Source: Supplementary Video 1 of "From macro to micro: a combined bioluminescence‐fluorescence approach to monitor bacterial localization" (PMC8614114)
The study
The authors build reporter constructs that make bacteria luminescent and fluorescent, and use them to follow the plant pathogen Pseudomonas syringae pv. phaseolicola (Pph) in leaves of common bean (Phaseolus vulgaris), from whole leaf to single cells.

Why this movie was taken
To look by confocal microscopy at bacteria in the leaf vasculature. Strain Pph RJ3 expressing eYFP was syringe-infiltrated (10^6 CFU/ml) into first true leaves of cultivar Tendergreen, in which RJ3 does not trigger the hypersensitive response; leaf discs were imaged 3 days later. Single panel: cyan, bacteria (eYFP, excited at 488 nm); red, chlorophyll autofluorescence; grey, bright field. 20x/0.70 objective, 100 frames. The caption calls it an xyz series, but the first and last frames show nearly the same view, so whether frames step through depth or time is unsure. No frame interval, clock or scale bar is given. Tissues are not labelled. The "clideo.com" text is a video-editor watermark.

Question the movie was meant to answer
Where are the bacteria within the leaf vascular tissue, how densely are they packed, and do any change position between frames?

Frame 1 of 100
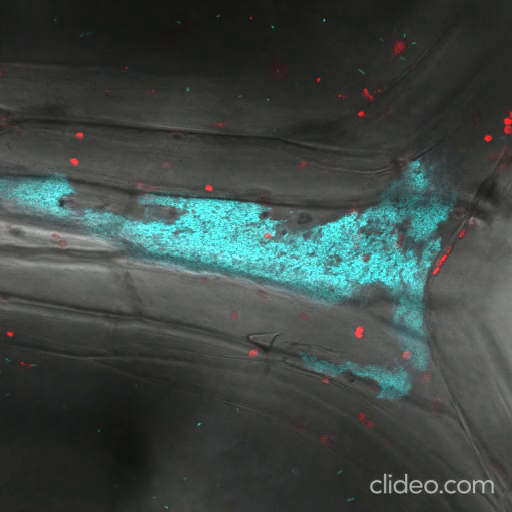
The bacterium Pph RJ3 is growing here as a massed colony along a bean leaf vein, three days after infiltration. Pph normally enters the apoplast, the wall-and-air space outside plant cells, where its type III secretion system delivers effectors that suppress immunity and it multiplies on leaked water and nutrients. Tendergreen mounts no hypersensitive response to RJ3, so rapid host cell death does not halt that growth.

The eYFP-expressing bacteria fill a long channel between smooth, lengthwise walls so tightly that individual rods merge into a grainy mass, broken by a few bacteria-free pockets. The elongated neighbouring cells carry only scattered chloroplasts, as expected of vein tissue rather than photosynthetic mesophyll. At the junction the colony divides and follows cell borders in both directions, with a thinner strand running back along another border. That branching suggests spaces between vein-associated cells; a xylem vessel remains possible, but no spiral or ring wall thickenings are evident to identify one. Sparse single rods lie outside the vein, perhaps in fluid around the tissue.

The colony is thus dense and locally confined. One frame cannot show whether its members swim, drift or stay fixed; later frames will test this, though a focus shift could mimic movement.

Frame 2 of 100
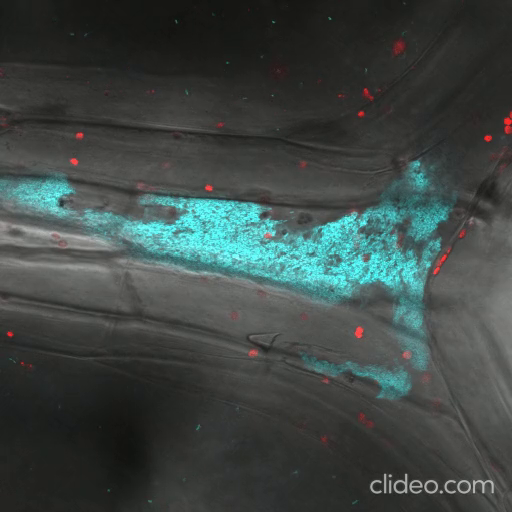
The packed Pph colony holds its place while the sparse bacteria beside the vein are mobile. Several of these outlying eYFP rods appear in new positions or are missing from this optical section, whereas the colony's margins, branches and bacteria-free pockets are unchanged, as are the cell walls and the chloroplasts within the tissue. Because that anatomy stays equally sharp, a substantial focus step is unlikely, so these two frames look more like successive times than different depths.

The outlying rods therefore probably are suspended in fluid, as suspected earlier. Pph has polar flagella and can swim, but small chlorophyll-bearing bodies out there, which cannot swim, also vanish or dim. Brownian motion or gentle flow, including movement out of the plane, could thus explain the change. In the colony, crowding and perhaps a secreted matrix would restrict movement; individual rods there are too dense to track, so local jostling cannot be excluded.

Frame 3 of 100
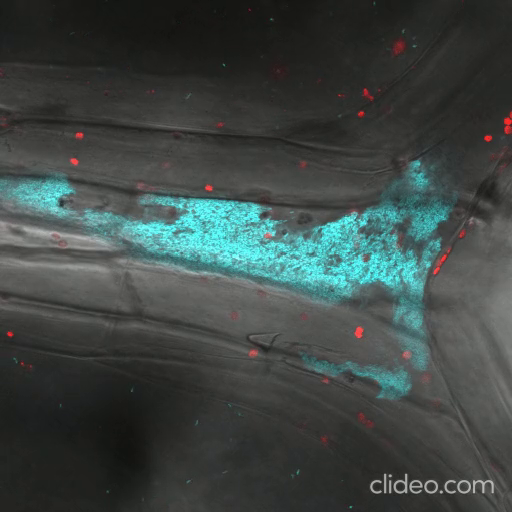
The Pph population stays split between a stationary vein colony and mobile cells in the surrounding fluid. The eYFP rods on both sides of the vein are again rearranged, while the colony's outline, branches and bacteria-free pockets are unchanged. With the walls and most tissue chloroplasts equally sharp, this second repeat strengthens the case for successive times over a depth series.

One rod just outside the vein seems to stay near its previous place but turns and dims, as a suspended cell would when it tumbles and tilts partly out of the optical section. If it is the same bacterium, it travelled little, which fits Brownian motion better than sustained swimming. Most other rods cannot be matched between frames, so flagellar swimming or gentle flow remains possible for them. These loose cells may have leaked from the cut disc into the mounting fluid.

Inside the colony, slight differences in fine grain could be bacteria jostling in place or detector noise; no net spread is visible.

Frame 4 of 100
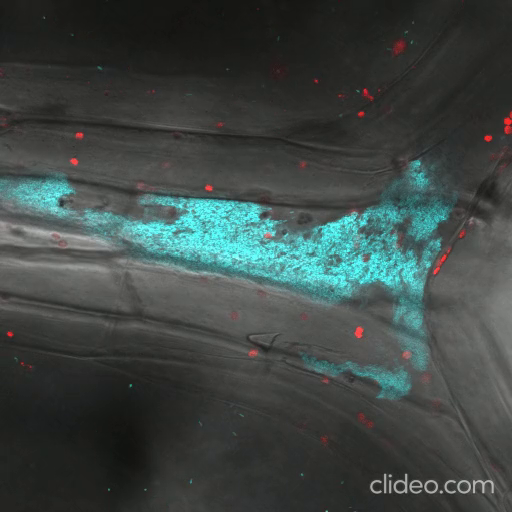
The colony's edge is fixed even where its bacteria have room to move. A single eYFP rod lying in the bacteria-free pocket against the upper wall keeps the same position and orientation as before, while rods in the fluid outside the vein have rearranged again. Crowding alone cannot hold that rod; it is probably stuck to a plant wall or held in a gel-like matrix, perhaps bacterial exopolysaccharide, though neither is labelled here.

Outside the vein, not every bacterium is loose: a faint rod at the tissue margin stays put and is probably attached, while another has newly appeared beside a nearby chloroplast cluster. A small chlorophyll-bearing body in the fluid has brightened and shifted slightly, apparently coming into the optical section. Because it cannot swim, passive motion must account for some of the rearrangement, but this does not exclude swimming by individual bacteria. The colony's borders show no growth or dispersal.

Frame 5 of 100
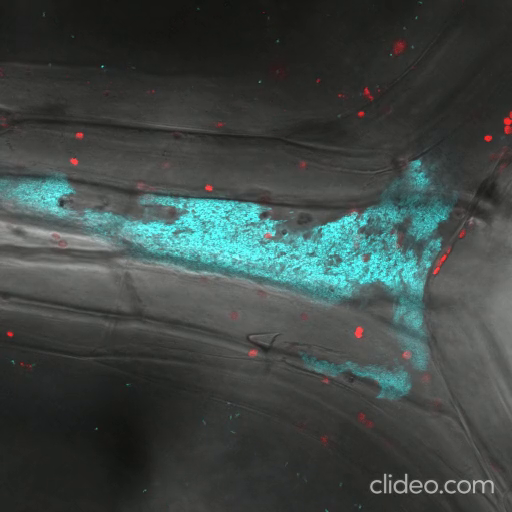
The loose Pph cells now look more like passive drifters than sustained swimmers. Several eYFP rods in the fluid beneath the vein have plausible partners close to their previous places, with altered angles or brightness, and these small displacements share no common direction. That favours Brownian translation and rotation over strong, uniform flow. The small chlorophyll-bearing body above the vein has also shifted slightly, a comparable step for something that cannot swim. Other rods appear or vanish without a clear match, so occasional swimming, or movement through the optical section, remains possible.

The rod that had appeared beside the chloroplast cluster has faded or left, so it was probably not firmly attached, whereas the faint rod at the tissue margin persists. Within the vein, the isolated rod in the bacteria-free pocket again keeps its position and angle, strengthening the case for adhesion or a matrix. The packed channel is still, but the looser lobe at the vein junction has begun to creep as one mass toward its outer tip, by only about a tenth of a rod length since the start.

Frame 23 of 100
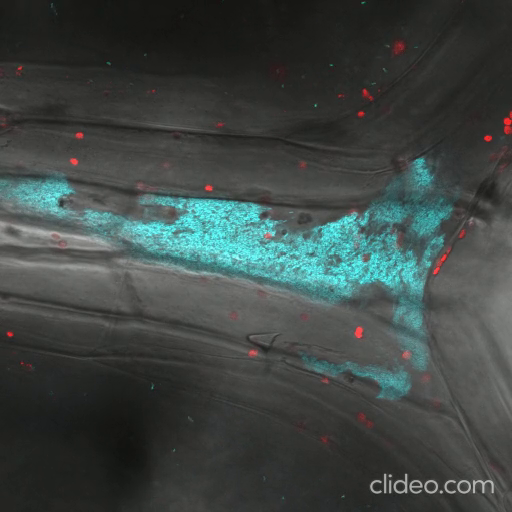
The Pph colony is splitting into a fixed part and a sliding part. The packed channel keeps its grain and bacteria-free pockets, but the lobe at the vein junction has moved as a coherent mass toward its outer tip and the far cell wall, by about half to one rod length since the start. Nearby chloroplasts and walls stayed still and equally sharp, and the direction has been constant, so this is displacement of a soft mass, not random jostling or a focus change. The boundary is abrupt: bacteria just upstream have not followed, which argues against a push transmitted along the visible channel. Its cause is not shown. The isolated rod in the upper pocket is still in place, which further supports adhesion or a gel-like matrix there.

In the fluid, some rods linger. One above the vein turns from lengthwise to nearly end-on with little displacement, and one below stays within about a cell length over several frames. This favours Brownian rotation and translation, or a loose tether, over swimming. Chlorophyll-bearing debris is also exchanged, one body appearing and another leaving, so passive motion continues. The stable anatomy again fits a time series.

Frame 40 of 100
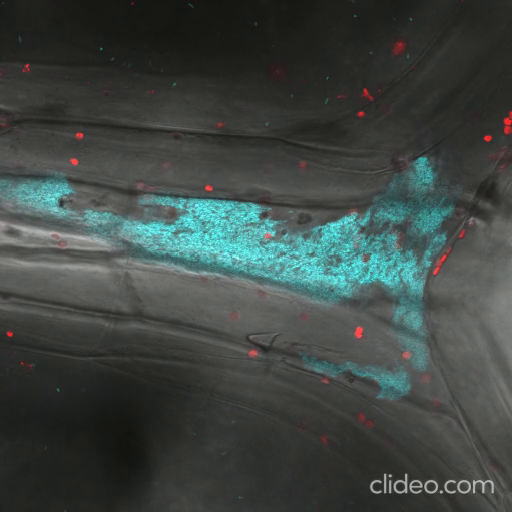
The junction lobe keeps sliding while the packed channel stays fixed. Since frame 23 the lobe has gone up to about half a rod length farther toward its outer tip, bringing its total to roughly one rod length, and bacteria now occupy more of its outer tip. Its grain travels with it, so the lobe moves as a cohesive mass, not as independently swimming cells. In the channel individual grains keep their places, so the bacteria there are neither swimming nor visibly jostling. The isolated rod in the upper pocket holds its place with at most a slight tilt, which means its anchoring outlasts many rounds of rearrangement outside. A static mass need not be a dormant one: bacteria in leaves typically divide over hours, probably longer than this interval.

In the fluid, the visible set of rods has been largely replaced, consistent with drift or swimming through the optical section. One chlorophyll-bearing body above the vein has shifted by about its own width, and the rods' small steps share no direction, so strong flow through this fluid is unlikely; other chlorophyll bodies stay fixed and probably stick to a surface.

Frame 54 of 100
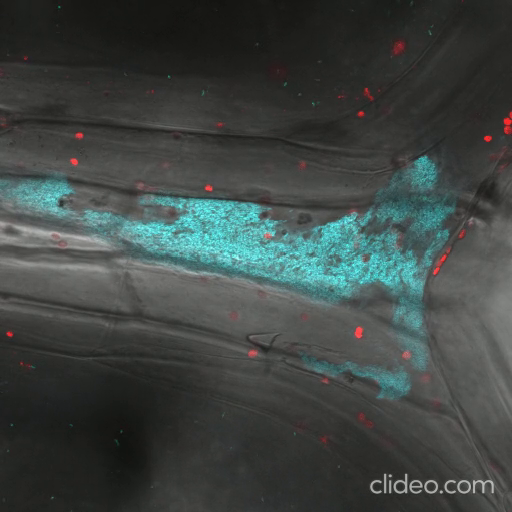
The junction lobe is now entering space that held no bacteria. Its wall-side strand has pushed its tip into the bacteria-free pocket along the neighbouring cell wall, and the lobe as a whole has slid one to two rod lengths since the start, at a roughly steady pace and in the same direction. The channel upstream, its pockets and the branch running back along the lower border have not moved. The lobe is therefore shearing past a fixed mass. Growth is a poor explanation, because it should displace the packed channel too and the imaging interval is probably short compared with a bacterial doubling time; slow fluid movement, matrix swelling or relaxation of the cut tissue could do it.

The loose cells keep turning over. More eYFP rods now lie in the fluid below the vein, but the number there fluctuates, so this probably reflects drift through the optical section, not release from the colony. Two neighbouring rods have stayed close together over the last few frames, which fits slow Brownian motion better than swimming; whether they are recent daughters is unknown. The wandering chlorophyll-bearing body above the vein has moved again and dimmed, so passive motion acts on unattached particles.

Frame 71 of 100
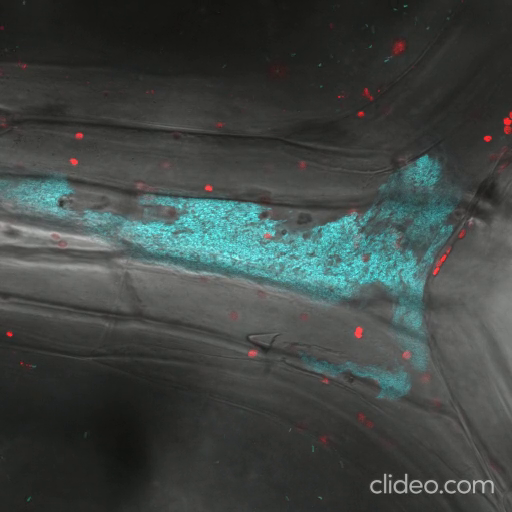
The colony's junction lobe continues its one-way slide and is filling the pocket beside the cell wall. Its wall-side strand runs along that wall, moving mainly lengthwise toward the lobe's tip and slightly closer to the wall, by nearly a rod length since frame 54. The pocket ahead of it, formerly empty, now gives more than half the eYFP signal of the packed channel. The adjoining chloroplasts and walls have kept their places and sharpness, so a focus tilt is unlikely. Bacteria just behind the strand's base are drawn along more slowly, while the channel farther upstream shows no shift, which suits a soft mass yielding at its weakest margin. Dim, fine-grained eYFP is appearing in the gap the lobe leaves behind, perhaps cells drawn in from another depth. The driving force remains a guess: slow fluid movement, matrix swelling or relaxation of the cut tissue.

Loose rods are now more numerous in the fluid above the vein and fewer below. No stream links them to the lobe, so passing drift or swimming explains this better than shedding, although release outside this plane would go unseen.

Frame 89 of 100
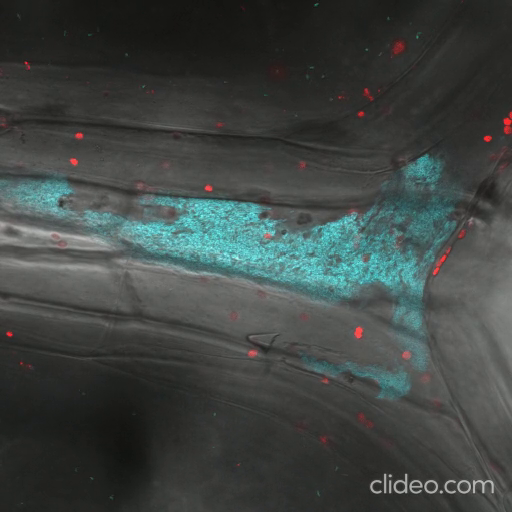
The junction lobe is still sliding outward in the same direction, and it is now deforming as it goes. The wall-side strand has advanced more than half a rod length since frame 71 and bacteria fill much of the once empty pocket along the wall. Behind the lobe, the bacteria-poor gap is partly filled with eYFP signal. In the upper lobe, dark clefts have opened: one lies along the boundary with the stationary mass, as expected where a moving layer shears past a fixed one, and another crosses the bacteria at the outer tip, where signal has started to thin. The lobe is probably a soft, loosely packed mass that tears or stretches while it creeps. The adjoining walls and chloroplasts hold their places.

Upstream, the bacteria-free pockets and the anchored rod are unchanged; stronger cohesion or tighter confinement between the channel walls could explain that stillness. In the fluid, most loose rods have been replaced, but one above the vein keeps nearly the same position over several frames, suggesting slow diffusion or loose attachment. No stream of cells leaves the lobe in this plane.

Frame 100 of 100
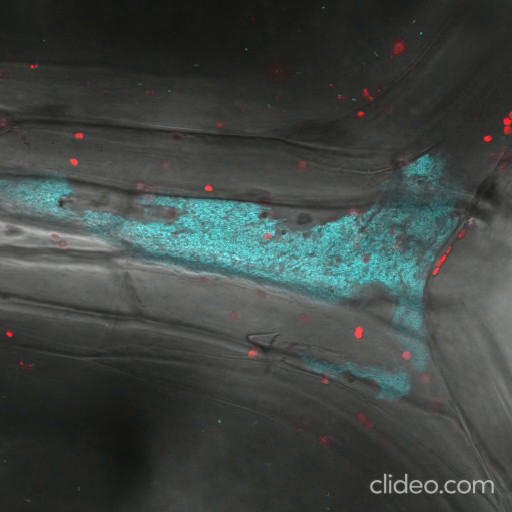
The Pph colony ends the movie with its packed channel where it began and its junction lobe displaced by about two and a half to four rod lengths. The lobe has kept one direction throughout and has not stopped: it still creeps outward over these last frames. Its wall-side strand now lies in a pocket that held no bacteria at the start, so part of the colony has occupied new space by sliding, without visible swimming. At the outer tip the bacteria are thinning and gaps have widened into a torn-looking band, while the gap behind the lobe has filled with dim eYFP; cells are probably also moving through the optical section. The channel's stillness could reflect confinement by its walls, a matrix, or both.

In the fluid, eYFP rods have been replaced again. A chlorophyll-bearing body above the vein drifts slightly and changes angle over successive frames, while a nearby cluster stays fixed, so passive motion persists without bulk flow. Swimming by some rods remains possible.

The unchanged anatomy supports a time series, probably too short to show growth. The bacteria are vein-associated, but whether they occupy xylem or intercellular space is unresolved.

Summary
Pph RJ3 exploits the bean leaf by multiplying outside living host cells. It lacks the genomic island carrying avrPphB, so Tendergreen's R3 resistance has nothing to recognise and RJ3 suppresses defence (PMC5026161). By three days it had already built the dense colony seen at frame 1, filling a channel along a vein and branching at a junction. The packed channel, its bacteria-free pockets and the surrounding walls then held still through frame 100, to well under a rod length.

The junction lobe did not. From the first frames to the last it slid as one mass toward its outer tip, at a roughly steady pace, past an abrupt boundary with the fixed bacteria. Its total displacement was about two and a half to four rod lengths. From about frame 50 its wall-side strand entered a bacteria-free pocket along the cell wall; near the end its tip thinned and clefts opened, while dim eYFP filled the gap behind. Sparse rods in the outside fluid rearranged throughout, alongside drifting chlorophyll-bearing debris. The channel's eYFP fell by about a third while most tissue chlorophyll signal changed little, which is probably photobleaching. Stable anatomy and focus favour a time series, though its duration is unknown.

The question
The movie answers this partly. Most visible Pph are in one vein-associated channel and its junction branches (frames 1 to 100). The tissue is not stained, so xylem lumen, intercellular space or the inside of a collapsed cell cannot be separated. Packing is near-confluent in the channel, broken by pockets, and rods are sparse outside; without a scale bar or resolvable cells, density cannot be counted.

Bacteria do change position, in two ways. Loose rods that can be followed step about two thirds of a rod length per frame, with no shared direction and no memory from one step to the next, as in Brownian motion. Faster cells could not be matched between frames, so swimming is neither shown nor excluded. The junction lobe slides coherently. The packed channel does not shift, and its fine grain stays recognisable from frame 1 to frame 100. In the authors' other movie, one day after inoculation and in a different leaf, separate rods in a vein channel rearrange almost completely between frames. Bacteria there can therefore be loose early on, and the stillness here probably comes with packing.

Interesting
First, the lobe moves as a soft mass while the adjoining colony stays fixed. Tissue relaxation after cutting, slow fluid movement or matrix swelling could drive it. Growth is unlikely: if the loose rods are diffusing freely, frames are probably only seconds apart and the movie lasts minutes. I am confident of the displacement and its direction but not the cause. Timed z-stacks of killed and living colonies, with a matrix-deficient mutant, would separate these. Pph is known to form microcolonies or biofilms in the apoplast (PMC4556710), but no matrix is labelled here.

Second, chlorophyll-bearing bodies lie within the colony's outline, and one in the channel keeps its place in every frame shown. They could be remnants of a collapsed host cell, implying bacteria inside dead cells, or chloroplasts above or below the colony. Their position is clear in projection only; a membrane dye, viability stain and z-stack would decide.

Third, a rod in a bacteria-free pocket stayed in place throughout, with at most slight tilting, while fluid rods rearranged, suggesting adhesion or a gel. My confidence is moderate. Matrix stains, fast tracking and a non-flagellated mutant would distinguish anchoring, Brownian motion and swimming.

